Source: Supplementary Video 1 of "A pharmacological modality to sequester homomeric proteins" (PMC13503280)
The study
The authors make bifunctional small molecules, two copies of a ligand joined by a linker, designed to bridge separate copies of a protein that naturally forms symmetric complexes, and test what they do to the protein in vitro and in cells. One target is Keap1, a homodimer that regulates the antioxidant response; its ligand here is bardoxolone.

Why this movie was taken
To follow the compound itself in living cells. U2OS cells (human) were given EL256, a Keap1-targeting bifunctional compound carrying the fluorophore BODIPY, and imaging began right after (2.5 µM in the matching figure; the caption gives no dose). Green is EL256 fluorescence; Keap1 itself is not labelled. Cells were also stained with LysoTracker red to find and focus on them, but that channel is not reported. Single panel, lattice light-sheet microscope, probably a projection of the volume. One frame every 30 min; printed clock (h:min:s) runs from 0:00:00 to 13:59:59. Scale bar 15 µm.

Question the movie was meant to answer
How do the amount and distribution of the compound's fluorescence in the cells change over time, if at all?

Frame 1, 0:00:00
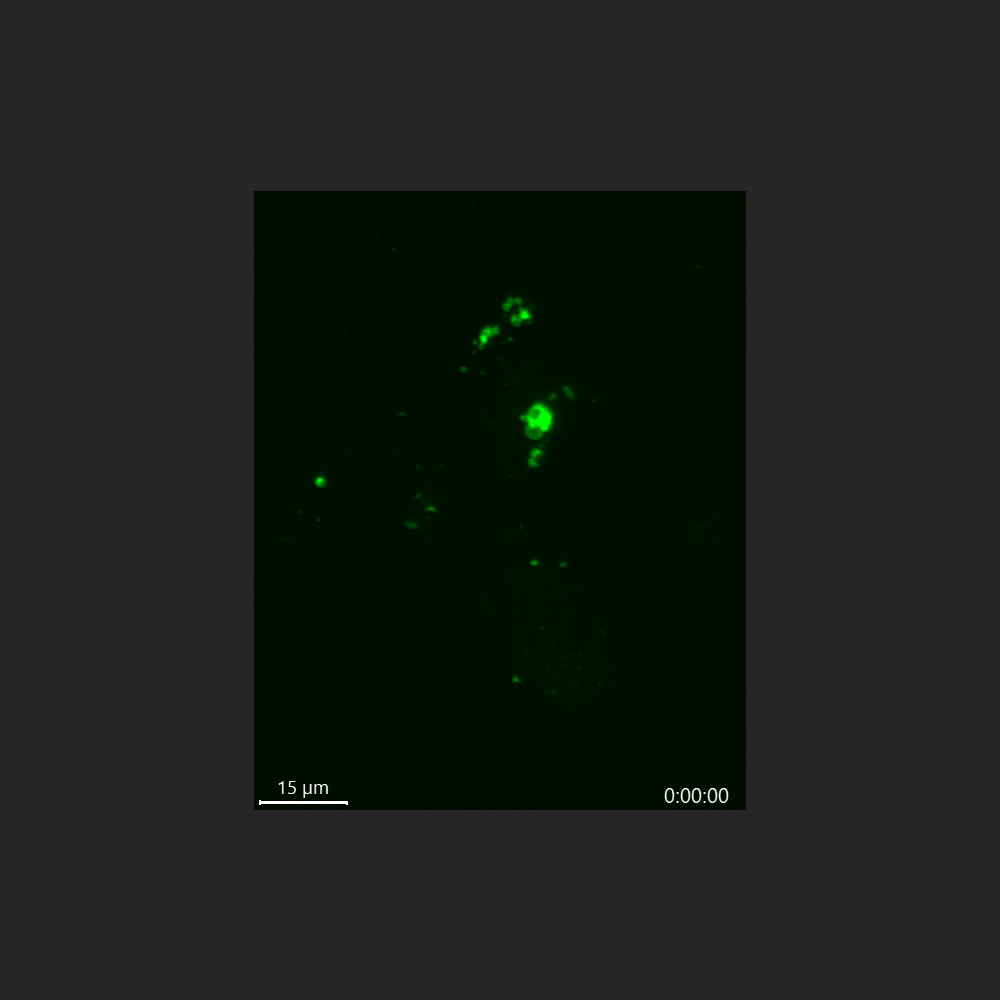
These human U2OS cells should contain Keap1, a mostly cytoplasmic homodimer that acts as the substrate adaptor for the Cul3 ubiquitin ligase. From other work, Keap1 normally holds the transcription factor Nrf2 and has it degraded. Electrophiles such as bardoxolone modify Keap1 cysteines, notably Cys151 in the dimer-forming BTB domain, so Nrf2 escapes and switches on antioxidant genes. EL256 carries two bardoxolone ligands and could link one Keap1 dimer to the next, potentially building larger assemblies. The movie follows only the compound, through its BODIPY, so it can test uptake, retention and redistribution but cannot show Keap1 or its assembly directly.

At the start, the cells hold little detectable EL256. Most of the cytoplasm is dark, and cell outlines and nuclei cannot be made out; one faint, speckled haze about 15 µm across may be a cell beginning to load. The strong signal is already confined to scattered puncta, a few clusters of roughly micrometre-sized bodies, and one bright body about 5–6 µm long with dimmer, rounded interiors, resembling grouped vesicles. These could be endolysosomes that took up compound quickly, lipid-rich compartments that attract a greasy BODIPY conjugate, compound aggregates on or outside cells, or autofluorescent granules. Signal this early is weak evidence for Keap1 assemblies, and provides the baseline.

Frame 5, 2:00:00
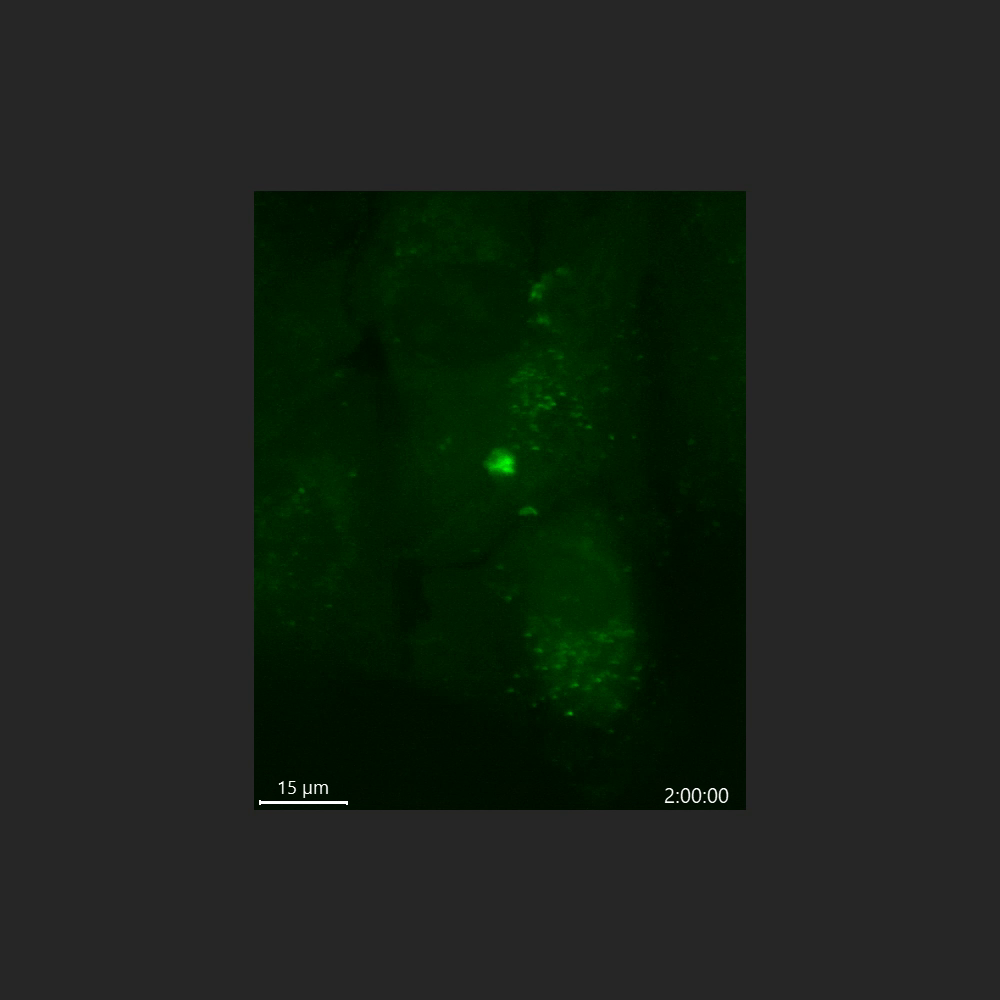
The cells are taking up EL256 and sorting part of it into small compartments. A diffuse signal rises gradually through the cell bodies, so dark gaps now mark the borders between neighbours, and one large oval, probably a nucleus, stays dimmer than its surrounding cytoplasm. This fits a greasy compound spreading through membranes and binding proteins, Keap1 possibly among them.

From 0:30 onward, submicrometre puncta multiply in two main clusters. The larger caps one side of a smooth oval, probably the nucleus, in the cell whose speckled haze was visible at the start, confirming that it was already loading. Such clustering beside the nucleus suits endolysosomes; lipid droplets or Keap1-containing assemblies remain possible.

The initial bright bodies follow a different course: the largest shrinks and dims, and others fade or vanish. One comparable body appeared in cell-free space only at 1:00, so some are probably extracellular aggregates or debris, although bleaching could contribute to the dimming.

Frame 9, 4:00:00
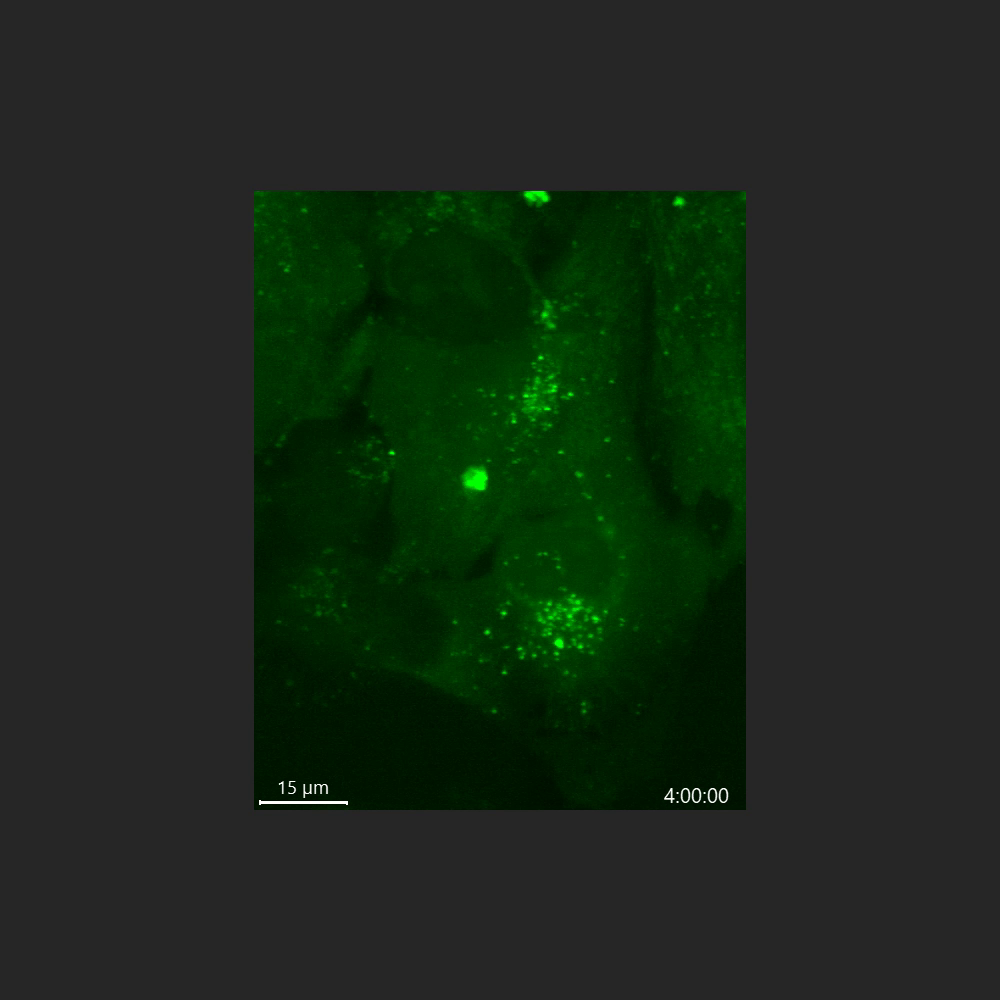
The cells keep loading EL256, in both the diffuse pool and the puncta. Cytoplasm brightens in nearly every cell, leaving the large oval nucleus clearly dimmer, and the two juxtanuclear clusters hold more intense, discrete puncta. New puncta also appear in neighbours that had few. Much of the gain comes in one step between 3:00 and 3:30, when puncta sharpen and even cell-free areas brighten, so a change in imaging exaggerates it. Discrete grains that stay gathered beside nuclei still suit endolysosomes best, without excluding lipid droplets or Keap1 assemblies.

One neighbouring cell draws in by 2:30, is a ball about 15 µm wide at 3:00, and at 3:30 is about twice as long as it is wide. By 4:00 flattened cytoplasm with two separate puncta groups lies there. This rounding, lengthening and respreading within 1.5 h fits mitosis, with EL256-loaded compartments shared between two daughters, though a chromatin marker is needed to be sure. The lower cell also flattens and spreads after 3:00.

The largest bright body persists. It brightens again, but mostly in the same step as everything else, so it is uncertain whether it gains compound.

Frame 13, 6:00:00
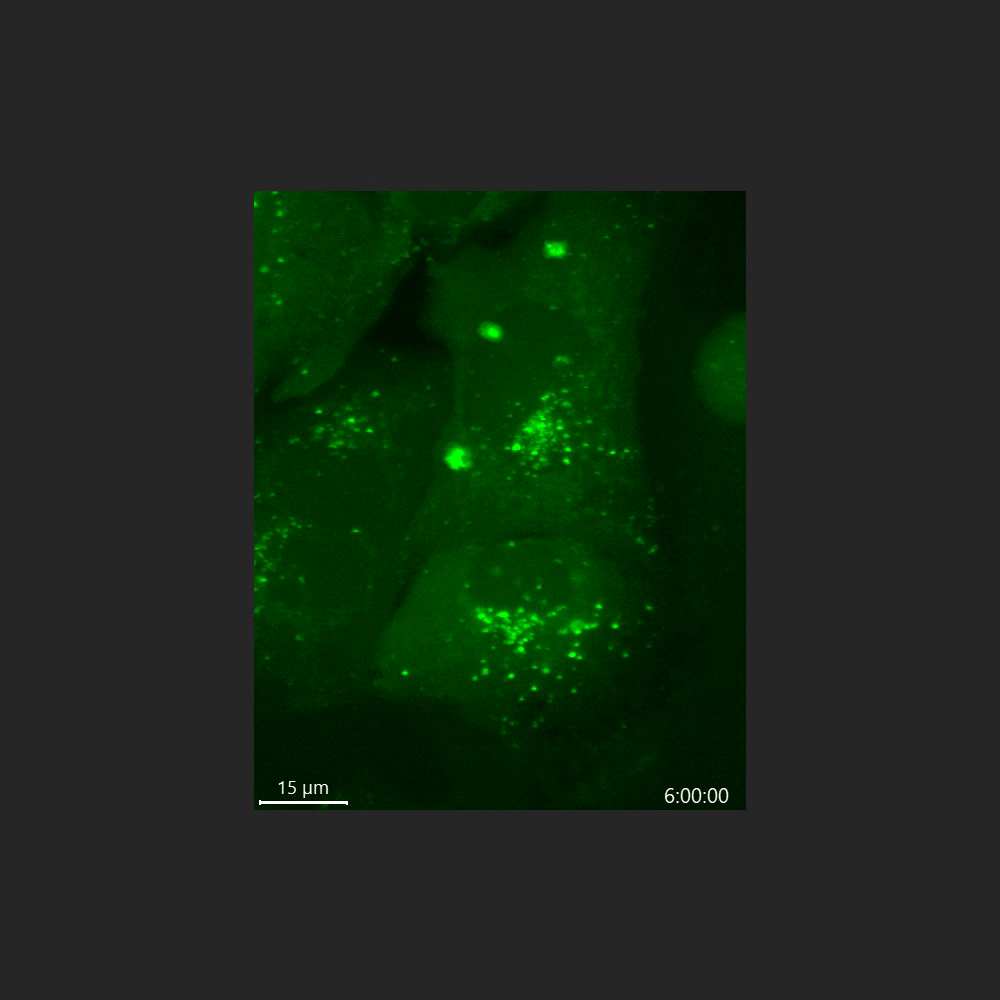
EL256 is now building up mainly in the puncta, while the diffuse pool gains little in most cells. That fits a cytosolic and membrane pool nearing balance with the medium while compartments go on trapping compound. Grains in the lower cell coarsen and spread into a band below its nucleus, and those in the two left-hand cells become clearly brighter. Fusing or filling endolysosomes would do this, but growing assemblies or lipid droplets could too.

The large oval nucleus moves out of view with its own cell, and by 5:30 a second dim nucleus shows directly beside the middle cluster, so that cluster belongs to a different cell. The two left-hand cells stay separate, each with its own dim nucleus and puncta group, which supports the earlier division.

The right-hand neighbour is flat, with a visible nucleus, at 5:00, but by 5:30 it has vacated that area and a smooth ball with few puncta sits at the edge. This is probably that cell rounding for mitosis, although detachment is possible.

The largest body from the start, now about 4 µm wide, stays near the middle cell's margin. A second, about 3 µm wide, appears abruptly by 5:30 beside that cell's nucleus, and another of similar size enters the view with the upper part of the cell. The abrupt arrival suggests material settling from the medium.

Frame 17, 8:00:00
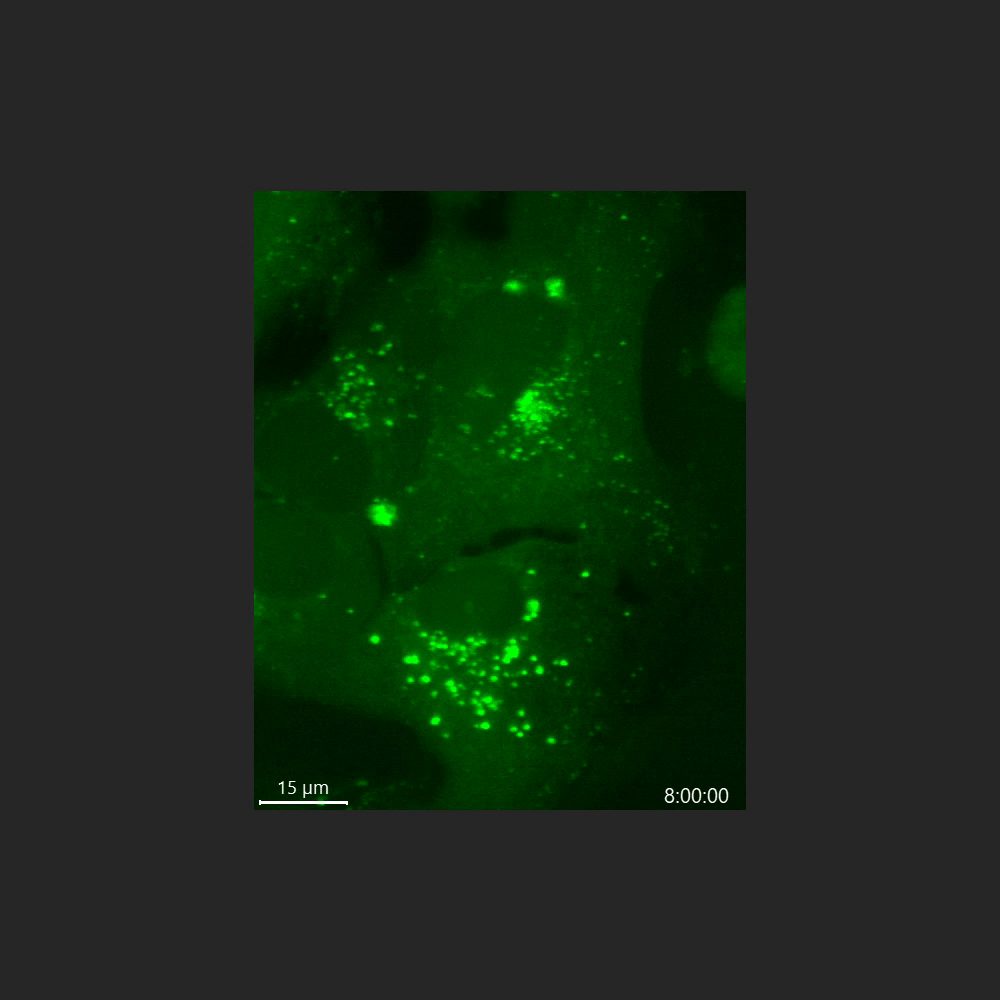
EL256 is collecting into larger compartments, though cells differ in how they arrange them. In the lower cell, fine grains give way to bright bodies, many about 1 µm wide, packed against one side of its nucleus. Fusing or swelling endolysosomes would do this, but lipid droplets or Keap1 assemblies could coarsen too. The middle cell keeps finer puncta but gathers them from 7:00 into a dense juxtanuclear core, probably by dynein-driven transport toward the centrosome, which favours membrane-bound organelles. The diffuse pool rises only modestly, so compartments still take most of the gain.

The 4-µm body that has been present from the start moves about 16 µm from the middle cell toward its left-hand neighbour, while the two 3-µm bodies that came into view by 5:30 converge near the middle cell's nucleus. Such separate paths rule out simple field drift and suggest material carried on or inside cells.

The right-hand cell is still rounded after at least 2.5 h, with no division visible, so detachment or delayed mitosis now looks likelier than the ordinary mitosis I suggested.

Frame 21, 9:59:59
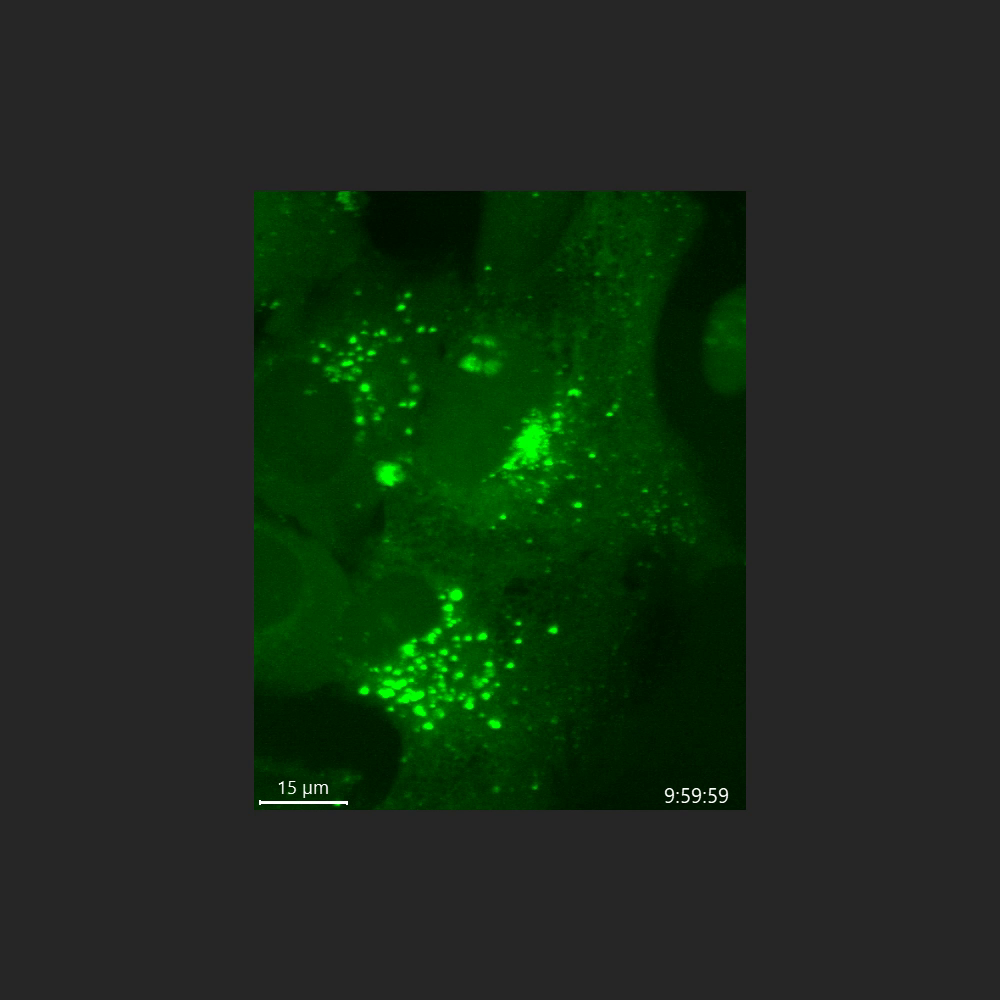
The cells keep concentrating EL256 in compartments that now look mature, while a second kind of compartment that excludes it appears. In the upper left-hand cell, fine puncta become rounder, brighter and more separate, spreading along the nuclear margin, so this cell follows the lower cell's earlier course. The lower cell holds discrete round bodies that brighten but do not merge into one mass, as filling endolysosomes or lipid droplets would. The middle cell's core packs tightly by 8:30 and stays beside its nucleus as that nucleus shifts, which supports anchoring near the centrosome.

From 8:30 to 9:30 small dark voids open in the lower cell's cytoplasm beside its nucleus, and then in the upper part of the middle cell. They could be vacuoles or unlabelled lipid droplets, and they mark a change in the cells rather than in the compound alone.

Cytoplasmic haze rises slightly and nuclei stay dimmer; this suits cytoplasmic Keap1 but equally membrane binding. The gap between the middle and lower cells nearly closes by 9:00, so both can still spread. The middle cell's two 3-µm bodies come to overlap its nucleus, so they must lie above or below it, on the surface or in thin cytoplasm.

The right-hand cell remains rounded after at least 4.5 h, with a bulge on its surface at 8:30, making ordinary mitosis unlikely.

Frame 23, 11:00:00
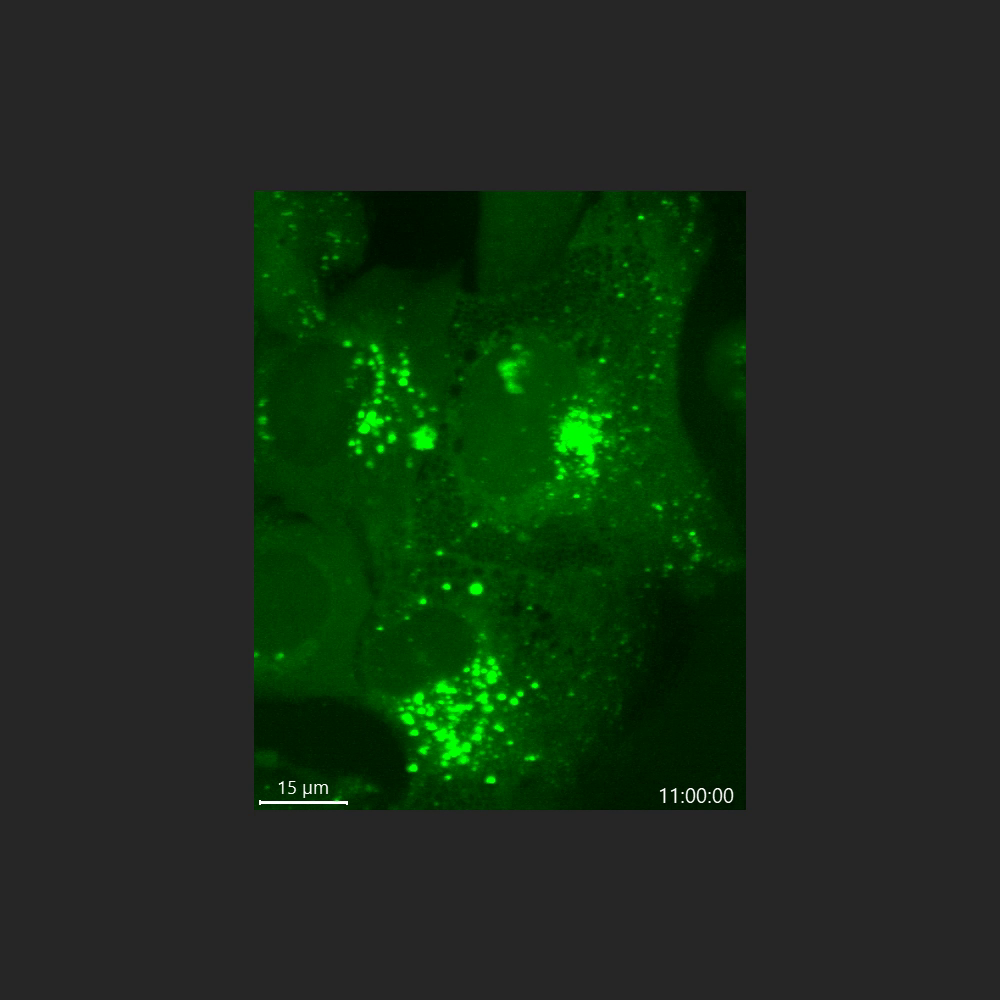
The cells keep EL256 concentrated in compartments, and the diffuse pool now outlines many others that exclude it. The dark voids that first showed at 8:30–9:30 spread, so that by 11:00 round voids up to about 2 µm wide stud the cytoplasm around much of the middle cell's nucleus and beside the lower cell's. If these are lipid droplets, a lipid-droplet identity for the bright puncta becomes less likely. They could equally be fluid-filled vacuoles: in breast cancer cells, 1.5 µM bardoxolone methyl swells the endoplasmic reticulum into vacuoles within 6–12 h (PMC4673258). No untreated cells are shown here for comparison.

The middle cell's core rounds up by 10:30, then becomes brighter and denser, as continued inward transport and trapping would produce. The upper left-hand cell gathers scattered bodies beside its nucleus, and the 4-µm body now lies close beside that group. In the lower cell, bodies stay separate, and one about 2 µm wide ends up beyond the nucleus, so individual compartments remain mobile.

The right-hand cell, only partly in view, is still rounded and is indented into two lobes at 10:30. Blebbing or a late division could look like this, so its fate stays unresolved.

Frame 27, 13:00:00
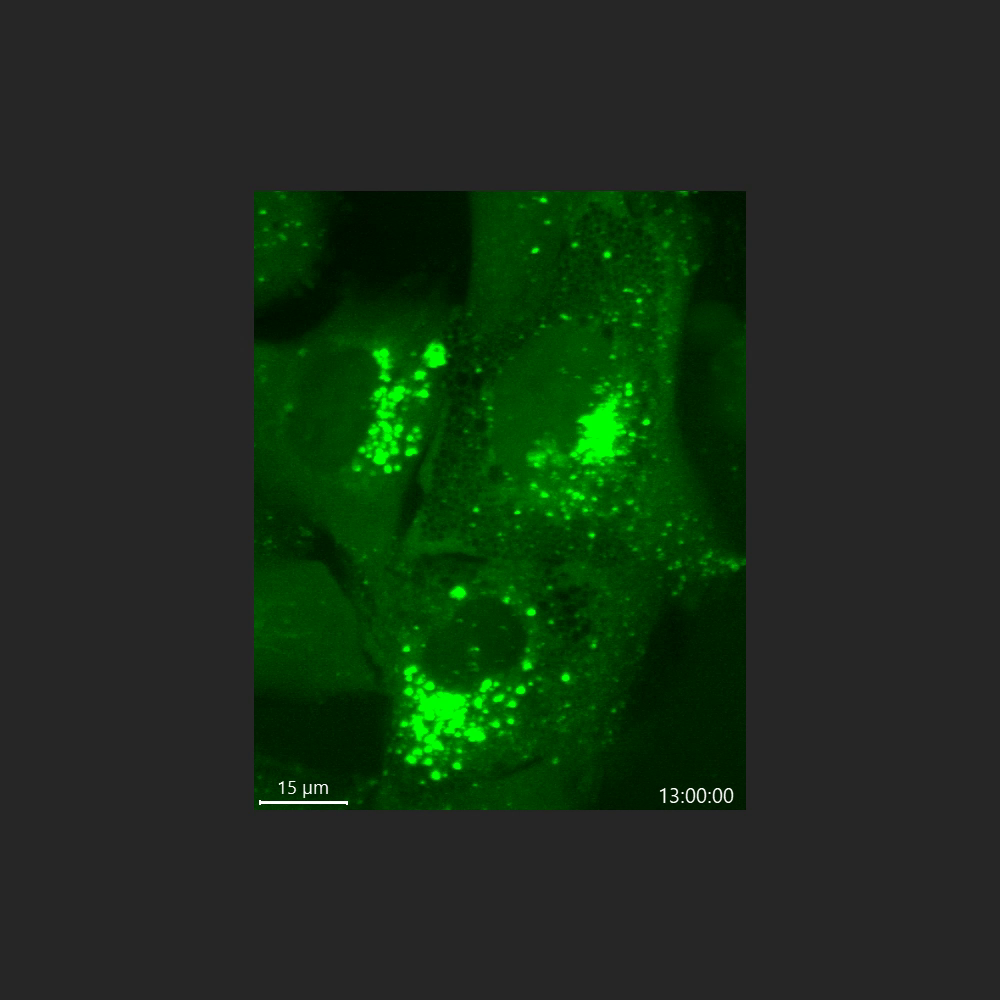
The cells now mainly gather EL256-loaded compartments into perinuclear cores, while the diffuse pool changes little. In the lower cell, bodies that were still separate at 11:00 crowd together from 12:00 and form a dense mass by 13:00, so my earlier view that they stay apart no longer holds. Clustering, fusion or overlap in projection could each account for this. The upper left-hand cell also packs its bodies into a tighter strip beside its nucleus.

In the middle cell, the dim body lying over the nucleus moves toward the bright core and lies beside it by 13:00, probably carried inward as an organelle, although surface material could also move this way. The 4-µm body abuts the left-hand cell's cluster at 11:30–12:00, then slides along its outer side to the far end without merging.

The dark voids increase until about 12:00 and persist, so they are not brief focus artefacts.

Some cells are failing to hold their shape. The right-hand cell, smooth until 11:00, becomes ragged and granular by 12:00 with dim rounded bulges around it, which suggests blebbing and death rather than division. The cell at the upper left corner pulls away from its neighbour by 12:00 and keeps shrinking from view, and slits open between the left-hand, middle and lower cells.

